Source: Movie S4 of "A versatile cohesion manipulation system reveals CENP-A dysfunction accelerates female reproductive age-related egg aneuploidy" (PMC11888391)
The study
The authors made knock-in mice in which the meiotic cohesin subunit REC8 carries a C-terminal FKBP12-F36V-mClover3 tag, so that REC8 can be imaged live and targeted for degradation, and use them to study causes of age-related egg aneuploidy.

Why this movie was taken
It is part of the basic testing of the knock-in line; Movie S3 is the wild-type counterpart. It shows one live REC8-FKBP12-F36V-mClover3 oocyte maturing in vitro, with no degrader stated. Grey: microtubules (mNeonGreen-MAP4-MTBD). Magenta: chromosomes (H2B-mScarlet). The REC8 tag is not shown as a separate channel. Single panel, confocal; stacks of about 40 µm with sections 1.5 µm apart (whether frames are projections is not stated). 149 frames, 6 min apart; printed clock 0.0 to 14.8 h; what time zero marks is not stated. Scale bar 10 µm.

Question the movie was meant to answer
How do the microtubules and chromosomes of an oocyte with tagged REC8 behave over time during meiosis, for comparison with wild type?

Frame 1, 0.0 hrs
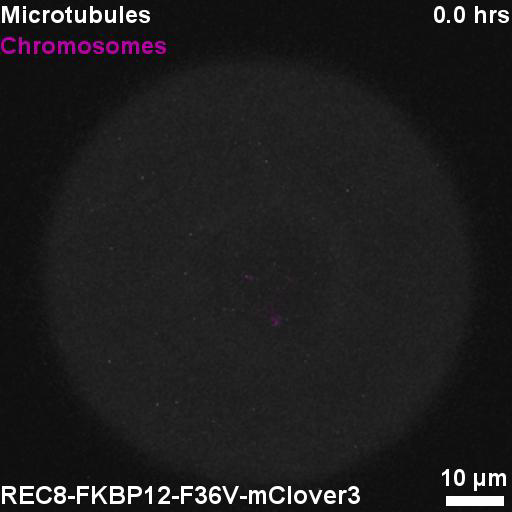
This is a fully grown mouse oocyte, about 70 µm across, and it appears still to be in prophase I, before any spindle exists. Its nucleus, the germinal vesicle, is probably intact: the MAP4-based microtubule reporter is slightly depleted from a rounded central area some 25 µm wide, and the few H2B-marked chromatin patches lie inside it. Around it the reporter is weak and nearly uniform, with no bundles or asters. The scattered bright specks could be small microtubule-organizing centres or just detector noise.

From other work, each bivalent at this stage holds two homologues joined by crossovers, and REC8 cohesin loaded before birth keeps the sister chromatids together. When CDK1 activity rises, the nuclear envelope breaks down and microtubules build an acentrosomal spindle. At anaphase I separase cleaves REC8 on chromosome arms, releasing homologues, while shugoshin-PP2A protects it at centromeres so that sisters stay paired until meiosis II. One homologue set then leaves in a small polar body.

The movie asks whether REC8 carrying a bulky C-terminal tag still supports this sequence. With no degrader stated, a poorly working tag might show as misaligned chromosomes, early separation, or delayed or failed anaphase. The tag itself is not displayed, so cohesin function must be inferred from chromosome behaviour.

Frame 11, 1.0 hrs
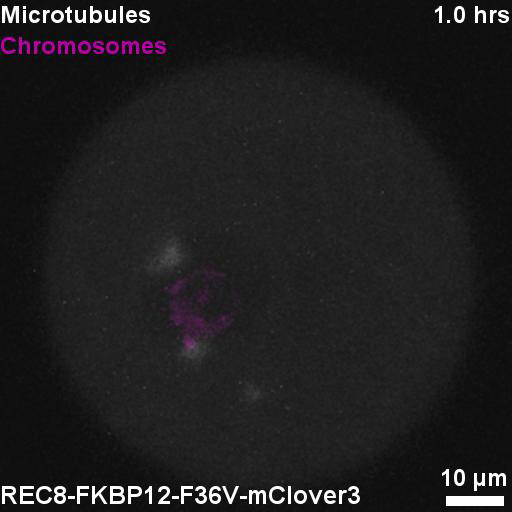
The oocyte is starting to build microtubules while it still appears to be in late prophase, with its nucleus not yet open. A MAP4-marked focus appears beside the nucleus by 0.7 h and grows brighter and broader. By 1.0 h a second touches the chromatin, while a third, fainter one has come several micrometres closer from the cytoplasm. These are probably acentriolar microtubule-organizing centres, activated as CDK1 and Aurora/PLK1 activity rises; dynein may be drawing the outlying one inward.

H2B-marked chromatin has changed from sparse patches into a stronger, broken ring about 12 µm across. Condensation fits, with chromatin perhaps surrounding the nucleolus, though rising H2B-mScarlet expression could add signal. The reporter-poor nuclear area remains, roughly 20 µm across and about as contrasted as at the start, so the envelope probably still keeps the reporter out. This area and its chromatin have moved some 10 µm away from the oocyte centre, toward the side where the first focus lies. Forces from that microtubule focus or actin-driven cytoplasmic flow could do this.

No spindle exists yet, and REC8 cohesion cannot be judged because individual bivalents are unresolved. The earlier specks now look like noise: they change between frames and do not grow into these foci.

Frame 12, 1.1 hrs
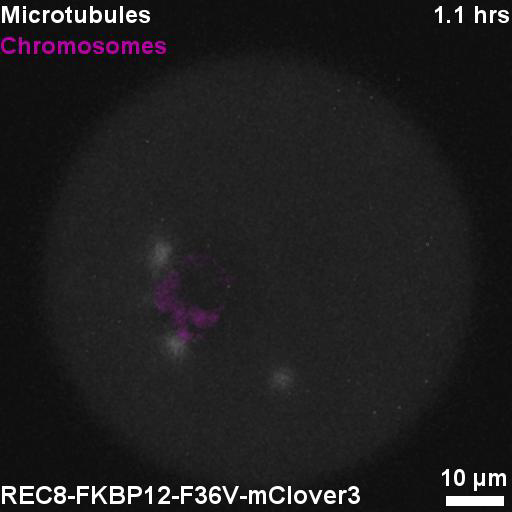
The oocyte still appears to be just before nuclear envelope breakdown, with its MAP4-marked organizing centres active but not joined into a spindle. The area around the chromatin remains as poor in reporter as it was six minutes ago, so the envelope probably still holds. The two foci beside the chromatin persist, and a small chromatin protrusion still abuts the lower one. This could be simple proximity across the envelope, or a local contact if the envelope is already opening there.

H2B-marked chromatin looks coarser, gathered into a few clumps on the side facing these two foci, while the opposite rim is thin and the interior has cleared. Continuing condensation around a nucleolus that has not yet dispersed would fit, although a slightly different view could also remove the interior signal.

The outlying focus is brighter and rounder, but lies about 5 µm from its former position and slightly farther from the chromatin. It either moved sideways or is a different organizing centre, so my suggestion of dynein drawing it steadily inward is not supported here. Bivalents remain unresolved, so REC8 function still cannot be judged.

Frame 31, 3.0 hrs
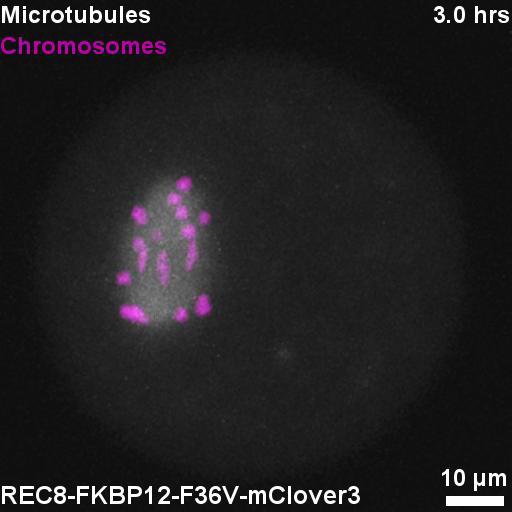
The oocyte has passed nuclear envelope breakdown and built an elongated microtubule mass around its prometaphase I chromosomes. The reporter-poor nuclear area disappeared between 1.2 and 1.3 h, so the envelope probably opened then, and the chromatin ring collapsed into a compact cluster by 1.4 h. MAP4-marked microtubules surrounded it by 1.5-1.7 h, and the two nearby foci merged into this mass, probably supplying microtubules alongside chromatin-driven assembly. The mass lengthened to about 32 µm by 2.6-2.8 h, probably through motor-driven microtubule sorting, but has already shortened to about 28 by 17 µm, so this first axis is not stable.

Individual chromosomes separated from the cluster, but they are spread along the spindle, many near its ends, and not yet congressed. From 2.4 h, several mid-spindle bodies stretch along its axis, as bivalents pulled toward opposite poles would. About 15 bodies are distinguishable, never more than the 20 bivalents expected, although overlap prevents a reliable count. Tagged REC8 therefore probably still links homologues, although separated univalents among the compact bodies cannot be excluded.

The outlying focus dimmed without joining, further weakening my inward-transport idea.

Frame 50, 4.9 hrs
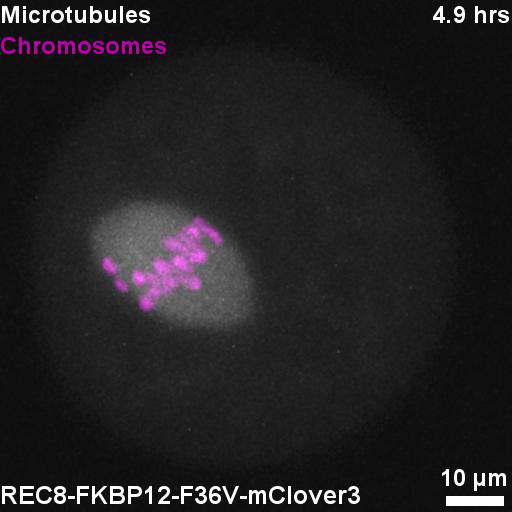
The oocyte has remodelled its meiosis I spindle and gathered most chromosomes near a metaphase plate. The MAP4-marked spindle first rounded up to about 24 by 22 µm by 3.6 h, growing wider as it shortened, then lengthened along an axis turned about 60° to roughly 32 by 20 µm. An end-on view of the earlier, 18 µm wide spindle would look round without widening, so the early axis probably did collapse while motors and organizing centres re-sorted microtubules. Repeated attempts before a stable bipolar shape are normal in mouse oocytes (PMC7253481). The stretch at 3.0 h therefore does not establish stable, correct attachments.

H2B-marked bodies, scattered at 3.6 h, formed a loose band across the new axis by 3.8-4.0 h and a tighter one by 4.3-4.6 h. Several stretched along the new axis at about 3.8-4.0 h, as bioriented bivalents would, suggesting tagged REC8 still holds homologues together. Alignment is incomplete: two bodies lie off the plate along one spindle flank, perhaps a stretched bivalent or two separate chromosomes. Error correction is probably continuing. No anaphase or clear migration toward the cortex has occurred.

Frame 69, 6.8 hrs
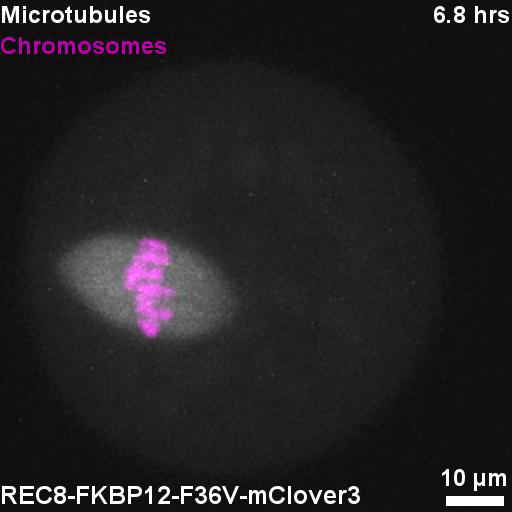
The oocyte has brought its chromosomes to a metaphase I plate and begun shifting the spindle toward the nearest cortex. The two off-plate bodies rejoined the plate edge by 5.5 h. Others then stood off on both sides: one toward the cortical pole at about 5.8-6.2 h that rejoined by 6.4 h, and two toward the inner pole from about 6.0 h that had joined by 6.7 h, leaving a compact band about 17 by 7 µm. Kinesin-driven congression and Aurora-dependent correction of faulty attachments probably account for these late arrivals, which occurred on both spindle halves rather than at one faulty pole.

At 5.8-5.9 h several bodies stretched along the axis yet stayed at the plate, as expected if tagged REC8 distal to crossovers holds homologues against opposing pulls. Widespread premature separation seems unlikely, although one or two univalents could be hidden.

The MAP4-marked spindle remained about 31 µm long but narrowed toward its poles and turned roughly 20°. Its leading pole moved from about 10 to 7 µm from the cortex, probably by actin-based transport. Anaphase has not begun.

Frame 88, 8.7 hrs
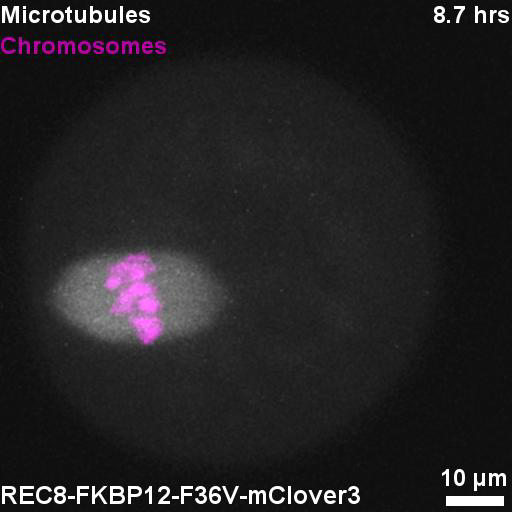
The oocyte is still holding metaphase I, but its chromosomes keep being pulled off the plate and brought back, so the plate of 6.8 h was not settled. The band loosened from 7.0-7.1 h, and by 7.4 h chromatin at one edge stretched about 7 µm toward the inner pole. A small, dim body then lay 3-4 µm outside the plate on the cortical side at 7.8-8.2 h. By 8.4 h it was no longer separate and probably rejoined, and the band has tightened again.

Chromosome oscillation and Aurora-dependent re-attachment probably explain these excursions. The dim body could be part of a stretched bivalent or a univalent. No two chromosome sets have parted, so most homologues are probably still linked by uncleaved tagged REC8, with APC/C still restrained.

The MAP4-marked spindle, about 30-31 µm long, continued outward: its leading pole came from about 7 to 4 µm from the cortex by 7.8-8.0 h, and its centre moved outward by some 3-4 µm over the whole interval. The pole then advanced little, probably because it had reached the subcortical layer, while the spindle swung roughly 25° and partly back, as actin-based forces acting on the whole spindle could make it do.

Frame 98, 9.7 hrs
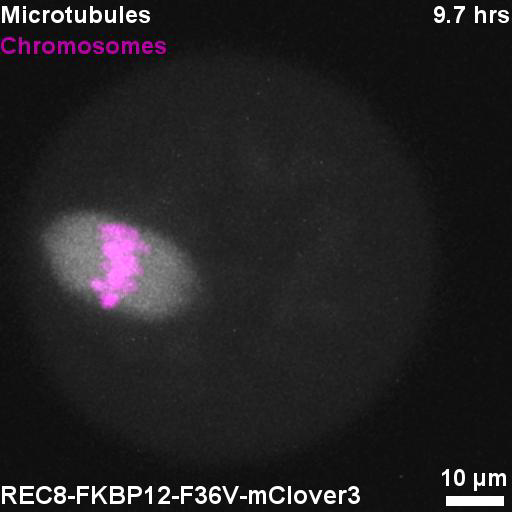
The oocyte is still in metaphase I, with the bivalents under tension and the spindle continuing to reposition beneath the cortex. The H2B-marked plate tightened by 8.9 h. At 9.0 h a thin chromatin extension reached about 4 µm toward the inner pole, and it was gone by 9.2 h. A small body then stood just off the plate on the cortical side at 9.5 h and touches its edge again now. These brief pulls probably reflect kinetochore forces acting on elastic bivalents and ongoing attachment correction. No homologue sets have parted, so tagged REC8 is probably still largely uncleaved; a univalent remains possible.

The MAP4-marked spindle turned roughly 20°, and its leading pole slid about 10 µm along the cortex to lie some 3 µm beneath it. The spindle's centre moved about 6 µm too. Faint cytoplasmic texture turned the same way by only about 8°, so some of this is probably the whole oocyte rolling, while the rest is spindle movement through the cytoplasm, perhaps actin-driven. The spindle looks slightly shorter, about 28 µm, with blunter poles, from either microtubule remodelling or tilt.

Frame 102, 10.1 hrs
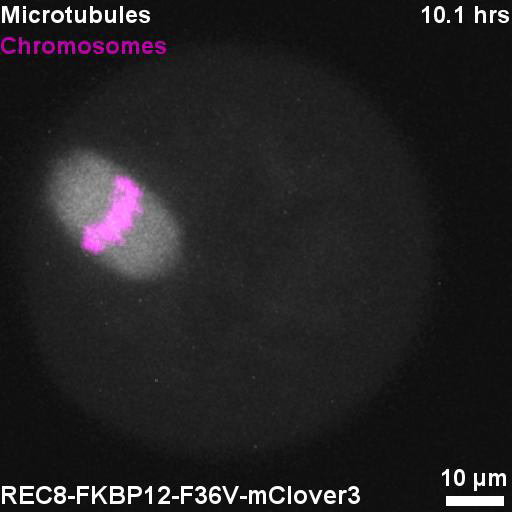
The oocyte remains in metaphase I, and its bivalents have gathered into their tightest alignment so far. The small H2B-marked body on the cortical side stood clear of the plate at 9.8 h, touched it at 9.9 h and had merged with its edge by 10.0 h. The plate has narrowed from about 8 to 5 µm, with that edge still bowed toward the cortical pole. Balanced kinetochore pulling on bivalents held by tagged REC8 would produce this, though a changed viewing angle could contribute. No homologue sets have parted, so widespread REC8 cleavage is unlikely.

The MAP4-marked spindle kept its length (27-29 µm) and its leading pole stayed 3-4 µm beneath the cortex, but it circled about 20° around the oocyte centre, fastest in the last six minutes, while its axis turned by a similar angle. Such matched turning is what rolling of the whole oocyte would give, and faint cytoplasmic texture did turn the same way, but by only about half as much (roughly 11°). The oocyte is therefore probably rolling while the spindle also slides beneath the cortex, perhaps carried by actin flow.

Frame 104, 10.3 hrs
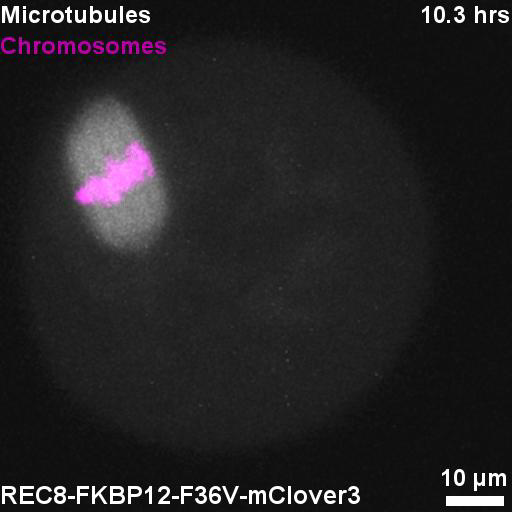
The oocyte is still in metaphase I, and its spindle is turning quickly beneath the cortex while keeping its structure. The MAP4-marked spindle stayed about 27 µm long, but its axis turned roughly 30° in 12 minutes while its centre circled the oocyte by only about half that angle. The leading pole remained a few micrometres from the cortex as the inner pole swung outward, bringing the chromosomes about 3 µm nearer the surface. Rigid rolling of the oocyte in the image plane, which I raised at 10.1 h, cannot alone explain this mismatch. Actin-driven flow or cortical pulling on the spindle could add the rest, as could an out-of-plane roll.

The H2B-marked plate lost its bow but became a little thicker and more ragged, so the tight alignment did not last. Slight bivalent oscillation or a changed viewing angle would explain that. No homologue sets have separated, so widespread cleavage of tagged REC8 remains unlikely.

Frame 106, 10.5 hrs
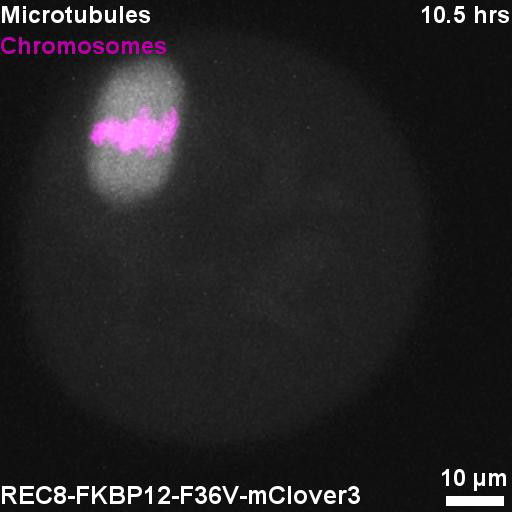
The oocyte is still holding metaphase I while its spindle keeps swinging beneath the cortex. The MAP4-marked spindle turned another 30° or so in the same direction, by about 12° in the first six-minute step and 20° in the second, and its centre circled the oocyte by only about two-thirds as much. The leading pole slid along the surface, staying 2-3 µm from the cortex, while the inner pole moved some 3 µm outward, so the spindle now lies more obliquely to the cortex. Faint cytoplasmic texture turned the same way by only about 7°, so in-plane rolling of the oocyte is a small part. The persistence favours sustained actin-driven flow or cortical pulling over random jitter, but an oblique roll of the whole oocyte could still contribute.

The H2B-marked plate turned with the spindle and kept its roughly 15 µm width and ragged faces, with short chromatin projections toward both poles near one edge. These are probably bivalents under opposing tension. Kinetochore attachments evidently withstand the swing, and no homologue sets have parted, so tagged REC8 is probably still largely intact and anaphase has not begun.

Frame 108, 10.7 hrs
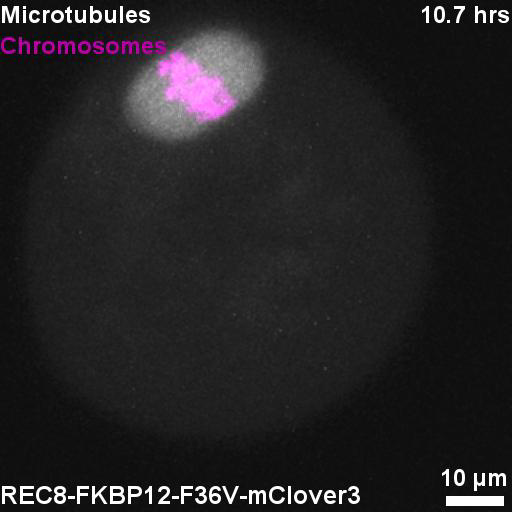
The oocyte is still in metaphase I, and its spindle is swinging from an oblique position toward lying side-on beneath the cortex. The MAP4-marked spindle, still about 26 µm long, turned roughly 45° in two similar steps, somewhat faster than before, while circling the oocyte by only about 25-30°. The formerly inner pole rose from about 16 to 9 µm below the surface, and one flank, with one end of the plate, now almost touches the cortex. Persistent actin flow or cortical pulling fits, but an oblique roll of the oocyte could still make a steep spindle look side-on.

From other work, chromatin this close activates cortical actin through Ran-GTP, but sending one homologue set into a small polar body would favour one pole facing outward, so further rotation may be needed.

The H2B-marked plate is thicker and lumpier, about 7 µm. Uneven bivalent tension, tilt, or very early separation could explain this, but no homologue sets have clearly parted.

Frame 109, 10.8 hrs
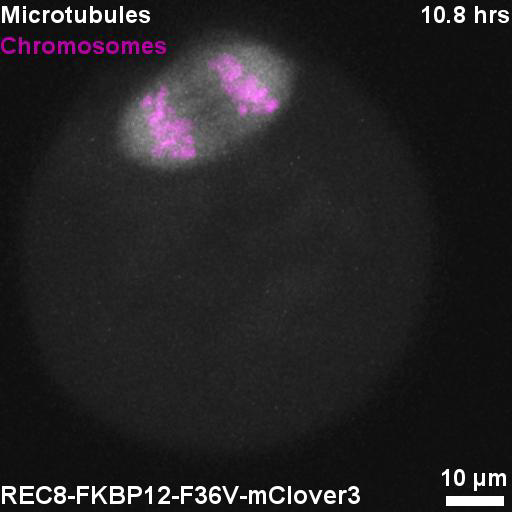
The oocyte has entered anaphase I. Within one six-minute step the H2B-marked plate split into two sets with centres about 15 µm apart, each set dimmer than the former plate, as expected when its chromatin is divided. APC/C has probably destroyed securin and cyclin B, letting separase cleave arm REC8 and release the homologues; tagged REC8 evidently does not block this. The lumpy thickening at 10.7 h may have been the first parting. The gap contains no obvious laggard or bridge, but unresolved chromosomes prevent checking segregation accuracy or centromeric cohesion between sisters. Division about 9.5 h after probable envelope breakdown is normal for mouse oocytes.

The MAP4-marked spindle lengthened from about 26 to 32 µm, its middle dimming while the poles stayed bright. Kinetochore pulling plus midzone sliding probably drives separation. Its earlier swing has nearly stopped: it still lies largely side-on, with one pole about 3 µm from the cortex and the other about 8, so extruding one set probably requires further rotation.

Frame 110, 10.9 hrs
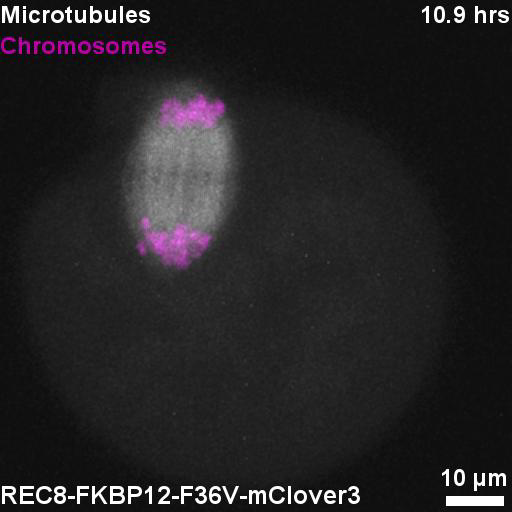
The oocyte is in mid-to-late anaphase I and has turned its spindle so that one homologue set faces outward. The H2B-marked sets moved from about 15 to 23 µm apart in six minutes, while MAP4-marked spindle length changed little (about 32 to 33 µm), so much of this step was probably poleward anaphase A movement. Microtubules now fill the space between the sets and have dimmed at the poles, consistent with central-spindle assembly; the faint dark equatorial line may mark antiparallel overlaps.

The axis turned by about 55° in the direction opposite to the metaphase swing, which undoes the side-on tilt and points outward the same pole that had led toward the cortex. The outer set now lies at the cortex, which dips beside the spindle, probably as polar-body protrusion and furrowing begin; in other oocytes, a midzone lying close to the cortex because the spindle is oblique induces furrowing earlier than usual (PMC6168559). Asymmetric actomyosin contraction could drive the turn, although the whole oocyte also shifted and probably rolled the same way by part of this angle.

One small body trails the inner set by a few micrometres, but no bridge is visible. Tagged REC8 still permits homologue separation; sister cohesion remains unresolved.

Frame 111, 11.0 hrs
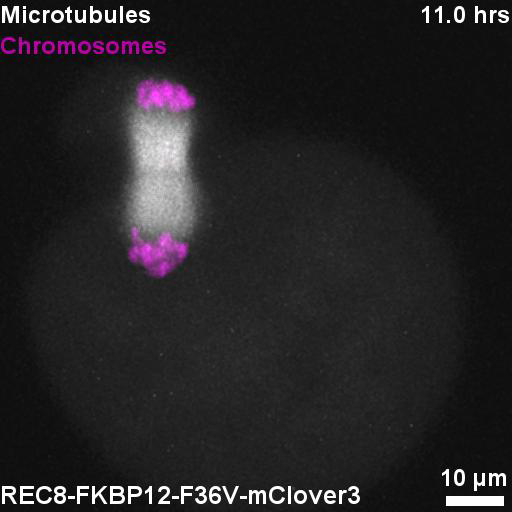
The oocyte is in late anaphase I and has begun cytokinesis, with a furrow closing around the central spindle as the polar body forms. The MAP4-marked spindle, about 19 µm wide six minutes ago, now has a waist of roughly 9 µm level with the indented cortex, probably squeezed by a RhoA-driven actomyosin ring. The outer homologue set and half-spindle project beyond the main oocyte outline, and dim cytoplasm beside them is probably the emerging polar body.

The H2B-marked sets moved from about 23 to 27 µm apart as the microtubule region between them lengthened by a similar amount, so midzone sliding (anaphase B) now dominates. The microtubules also brightened, as compression and bundling would produce. The dark equatorial line persists at the waist, supporting an antiparallel overlap zone where crosslinkers may exclude the reporter.

The trailing body now joins the inner set as a short projection, so it was not left behind. No chromatin bridge spans the furrow, consistent with release of tagged REC8 from chromosome arms.

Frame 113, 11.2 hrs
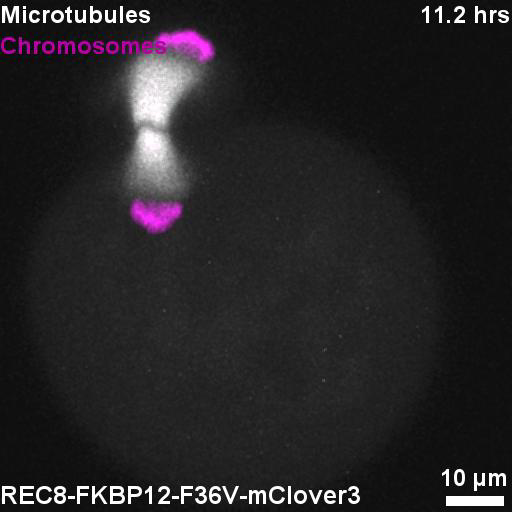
The oocyte is closing its cytokinetic furrow and converting the central spindle into a midbody, so the first polar body is nearly pinched off but still connected. The MAP4-marked waist narrowed from about 9 to 6 and then 5 µm. The microtubules beside it brightened, as bundling by the contractile ring would produce, while those near the inner set thinned, probably by depolymerization. The dark line sharpened at the narrowest point, strengthening its reading as a crowded antiparallel overlap that excludes the reporter.

Homologue sets separated only from about 27 to 29.5 µm, all in the first step, so anaphase B is ending. Both sets and the furrow then kept moving outward together, probably with polar-body extrusion, though oocyte drift could add.

The H2B-marked sets became smoother and more compact, and the inner projection was absorbed. This fits telophase clumping; from other work, no interphase nucleus forms before meiosis II. No bridge crosses the furrow, so tagged REC8 leaves no visible linkage between homologues.

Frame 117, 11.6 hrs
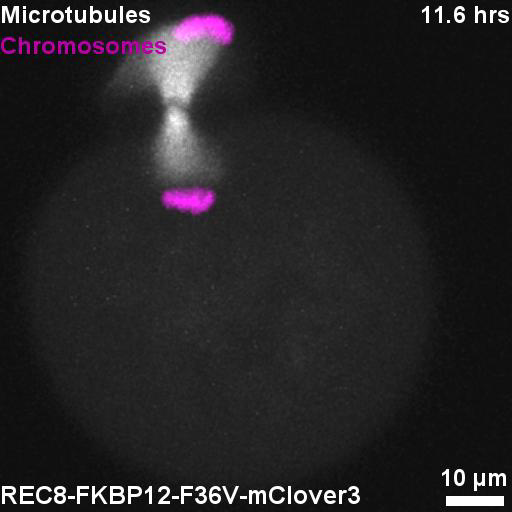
The oocyte is in late telophase I, with its furrow tightening slowly around a maturing midbody that still joins it to the polar body. The MAP4-marked bridge narrowed from about 5-6 to 3-4 µm, much more slowly than before, probably because packed microtubules resist the contractile ring. The dark overlap line persists, with no visible abscission. Microtubules dimmed in both halves, most clearly toward the inner set, consistent with depolymerization as CDK1 activity dips. A faint reporter-marked wing spread from the outer half, either splayed microtubules or the polar body's cytoplasm.

The H2B-marked sets stayed about 29-30 µm apart, so anaphase B has ended. The inner set flattened from a wedge into a bar about 9 by 4 µm, through regrouping or tilt. The division axis became more perpendicular to the oocyte surface, probably as the cortex re-rounds, although rolling could contribute. No chromatin bridge persists, consistent with tagged REC8 releasing homologues; sister cohesion remains unresolved.

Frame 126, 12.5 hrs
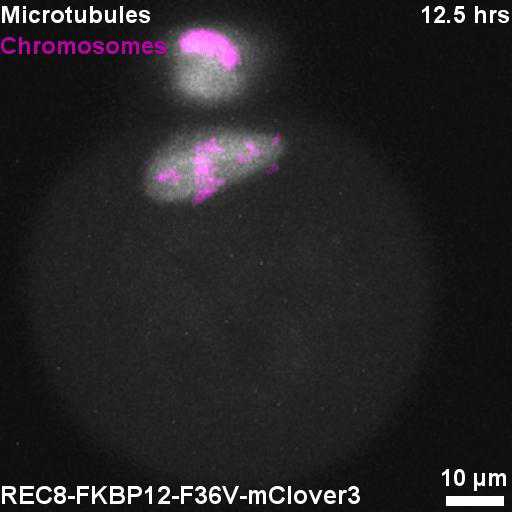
The oocyte has passed straight from meiosis I into prometaphase II, building a new spindle without an interphase nucleus. Its compact H2B-marked set became lumpy from 11.8 h and loosened further by 12.0 h while the midbody was still present. By 12.2 h MAP4-marked microtubules had spread among the chromosomes as the bridge thinned to a thread. By 12.4 h the bridge was essentially gone and a spindle about 23 µm long had formed. Rising CDK1 activity, with Ran-GTP and the chromosomal passenger complex promoting assembly around chromatin, probably drives this. Bridge microtubules have been lost, but membrane abscission is not directly visible.

The spindle, now about 25 µm long, turned to lie nearly parallel beneath the cortex. Many chromosomes form a central band, but others remain near both ends, so congression is incomplete. This start of alignment suggests centromeric tagged REC8 still joins many sisters, although separated chromatids among the outliers cannot be excluded. The polar body's chromatin stays clumped beside a rounded microtubule mass, with no comparable spindle.

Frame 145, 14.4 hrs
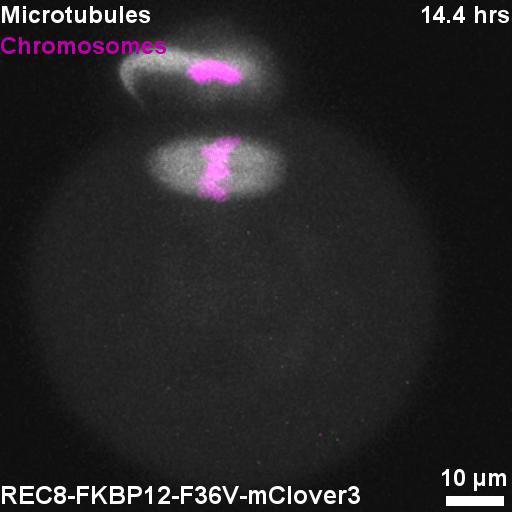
The oocyte has finished congressing its chromosomes and reached metaphase II. The central band seen at 12.5 h persisted and gathered the rest: it held about 60% of the H2B signal through 12.5-12.9 h, while outlying bodies still reached both poles at 12.8 h. These came in by steps, with most gathered centrally by 13.1-13.3 h; at 13.4 h one faint body remained near a pole, and none stood clear of the plate by 13.8 h, when the band held almost 90%. Brief projections followed at 14.1 and 14.3 h. Plus-end motors and Aurora-dependent attachment correction probably drove this. The plate supports sisters still being joined by protected centromeric tagged REC8, but a few single chromatids could align within it.

The MAP4-marked spindle became a smooth barrel, about 24 by 11 µm, parallel to the cortex. It slid some 7 µm along the cortex relative to the polar body between 13.1 and 14.0 h and then partly back, probably with cortical actin flow or spindle drift. No anaphase II has begun; from other work, EMI2 restrains APC/C until fertilization, although this plate is still too recent to prove arrest.

The polar body's chromatin stays clumped while its microtubules extend into a curved bundle, probably bending along its membrane, without forming a bipolar spindle.

